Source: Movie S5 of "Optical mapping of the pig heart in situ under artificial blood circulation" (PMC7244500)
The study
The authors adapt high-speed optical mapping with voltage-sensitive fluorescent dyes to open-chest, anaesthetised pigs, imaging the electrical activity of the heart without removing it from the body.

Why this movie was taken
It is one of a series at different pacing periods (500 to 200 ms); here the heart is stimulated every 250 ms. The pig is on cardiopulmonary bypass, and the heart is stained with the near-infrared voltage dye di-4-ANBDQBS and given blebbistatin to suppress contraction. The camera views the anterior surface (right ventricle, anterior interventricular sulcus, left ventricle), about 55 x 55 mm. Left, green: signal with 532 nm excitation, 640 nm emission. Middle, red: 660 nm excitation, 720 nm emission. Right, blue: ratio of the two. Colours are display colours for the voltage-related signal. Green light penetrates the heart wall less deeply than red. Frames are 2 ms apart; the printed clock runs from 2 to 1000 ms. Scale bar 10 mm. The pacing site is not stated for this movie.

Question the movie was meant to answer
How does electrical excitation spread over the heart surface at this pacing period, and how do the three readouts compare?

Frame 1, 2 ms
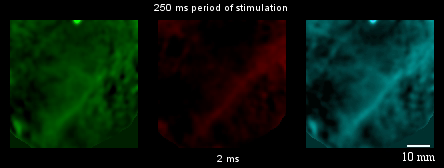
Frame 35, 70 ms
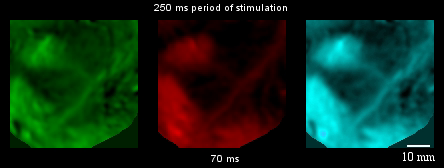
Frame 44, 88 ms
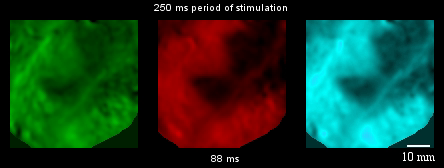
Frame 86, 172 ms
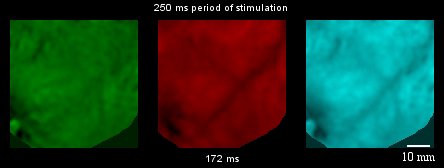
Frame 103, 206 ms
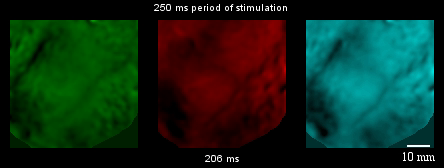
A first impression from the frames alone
Resting picture alternates every 500 ms although excitation repeats every 250 ms. Seen: the sulcus and its arc are bright at rest at 2, 514-552 and 1000 ms, and not at 258-286 or 770-800 ms. During recovery the sulcus is dark at about 172-206 and 684-716 ms but bright at 458-486 and 970-1000 ms. Activation stays one-to-one and mostly within about 2 ms. Established: fast pacing can make calcium release and contraction alternate while every beat still conducts. Inference: residual mechanical alternans under incomplete blebbistatin block is the simplest reading. A 500 ms rhythm from outside the paced ventricle (atria beating at about 120 per minute, or the bypass pump) would look the same over four beats. The background mentions no alternation.

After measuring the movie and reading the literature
Coronary groove pulses at its own clock
In one paced pig heart the tissue over the coronary groove brightens and dims about every 0.47 seconds, both at 250 ms and at 200 ms pacing, so the apparent every-other-beat change is probably an unidentified independent rhythm falling in and out of step with the pacing, rather than the ventricle alternating.

Three limits come first. No pump, pressure or atrial record exists, so the cause is untested. Only one movie can separate the two periods. And the paper's own traces at these pacing rates (Fig. S2) could not be opened.

The first reader saw the groove between the ventricles, with its side arc, bright at rest before one beat and not before the next. That is real in 4 of 4 beats of Movie S5. Resting level over the sulcus runs 82, 47, 81, 45 in green and 42, 15, 42, 21 in red, while off-sulcus activation repeats within about 2 ms. The odd-minus-even picture draws the sulcus, arc, right ventricular streak and left ventricular mottling.

Mechanical alternans predicts a rhythm of two pacing periods: 400 ms in the 200 ms movie, S6. There, sulcus contrast instead fits 466-468 ms in green and ratio with 1.1% unexplained; steady 400 ms alternation leaves 29-32%. In green, 909 of 914 sulcus pixels prefer 440-500 ms and none lies near 400; in red, 729 of 729. The pattern slips over five beats: +10, -9, +5, -0.5, -5.5. None of 19,500 simulated alternans records, most with drifting strength, matched both period and fit. At 250 ms pacing the best period is 472-474 ms, but there simulated alternans sometimes does as well, so S5 alone decides nothing.

The likeliest reading is a clock near 2.1 Hz that ignores the pacing. A roller-pump pulse through the vessels is favoured, since peristaltic bypass pumps were used; atrial beating is the main alternative.

Evidence against is substantial. The oscillation is almost missing at 300 and 400 ms pacing, as a pacing-dependent cause would predict. A flexible alternans model with changing strength fits nearly as well in the averages and, with six times the parameters, better in most single pixels. Outside the sulcus the period is less uniform: 979 of 1730 left ventricular green pixels prefer 440-500 ms and 309 lie near 400.

The paper reports alternans at 250-200 ms under green, not red, reads it as electrical, and says the ratio barely shows it. Over the sulcus the movie shows it in red and ratio too. Green-to-red timing differs between movies, as expected if colours were recorded in turn, which is inferred. Nearest opened work covers motion artefacts and vessel pulsation but not this imitation. A longer record with pump pressure and an atrial electrogram would settle it.

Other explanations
(a) Residual mechanical alternans: for, contraction was sometimes incompletely suppressed; signal present at 250 and 200, near absent at 300 and 400 ms; drifting-amplitude alternans fits nearly as well. Against, steady 400-ms form leaves 29-46% in S6; beat pattern slips; colour offset not fixed. About 15%. (b) Electrical alternans, as the paper reads its green traces: for, known at fast pacing. Against as main cause, activation constant; off-sulcus red APD50 changes 2-10 ms while the sulcus changes about 38 ms and its resting level moves; pattern draws vessels. Off-sulcus green APD50 does change more, up to 30-40 ms near the RV centre, so a true small component is not excluded. About 3%. (c) Display, splice or scaling artefact: three panels, no jumps; about 2%. (d) Retrograde 2:1 atrial capture: predicts exactly 400 ms in S6, disfavoured with (a). (e) Vessel filling versus tissue displacement as the optical cause: untestable, the movies are normalised and hold no anatomy.

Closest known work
PMC7244500 (source, opened): same movies; reads green beat-to-beat change as voltage alternans; differs in cause and does not describe the sulcus signal in red and ratio. Nearest other paper opened: PMC10952556 (review of optical mapping in contracting hearts, passages): same in that residual motion distorts traces and ratiometry alone can mislead during alternans; the passages returned describe no independent rhythm imitating alternans. PMC4314073 (opened): retinal vessels pulsing by haemoglobin absorption, extracted with harmonic regression; same optical principle, other organ, locked to the heartbeat. PMC6704389 (in vivo pig ratiometry): not in the open collection. Seven searches showed no paper by title or opening on pump- or atrium-driven pseudo-alternans; that is not proof of absence. Left as new: only the unlocked ~470-ms pulsation in these two movies.

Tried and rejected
Sign of green versus red to separate motion from voltage: rejected, colours appear not simultaneous. S2 for an independent period: 500 and 470 ms too close over two beats. S9: best period ran to the search limit (690 ms), inconclusive. A hand estimate of peaks in S6 first looked like 410 ms, which would favour alternans; the fit and beat-by-beat slip overturned it. A first simulation with rich waveforms was unfair to smooth alternans, so a near-sinusoidal one was added: it left S6 decisive against alternans drifting this way, and S5 undecided.

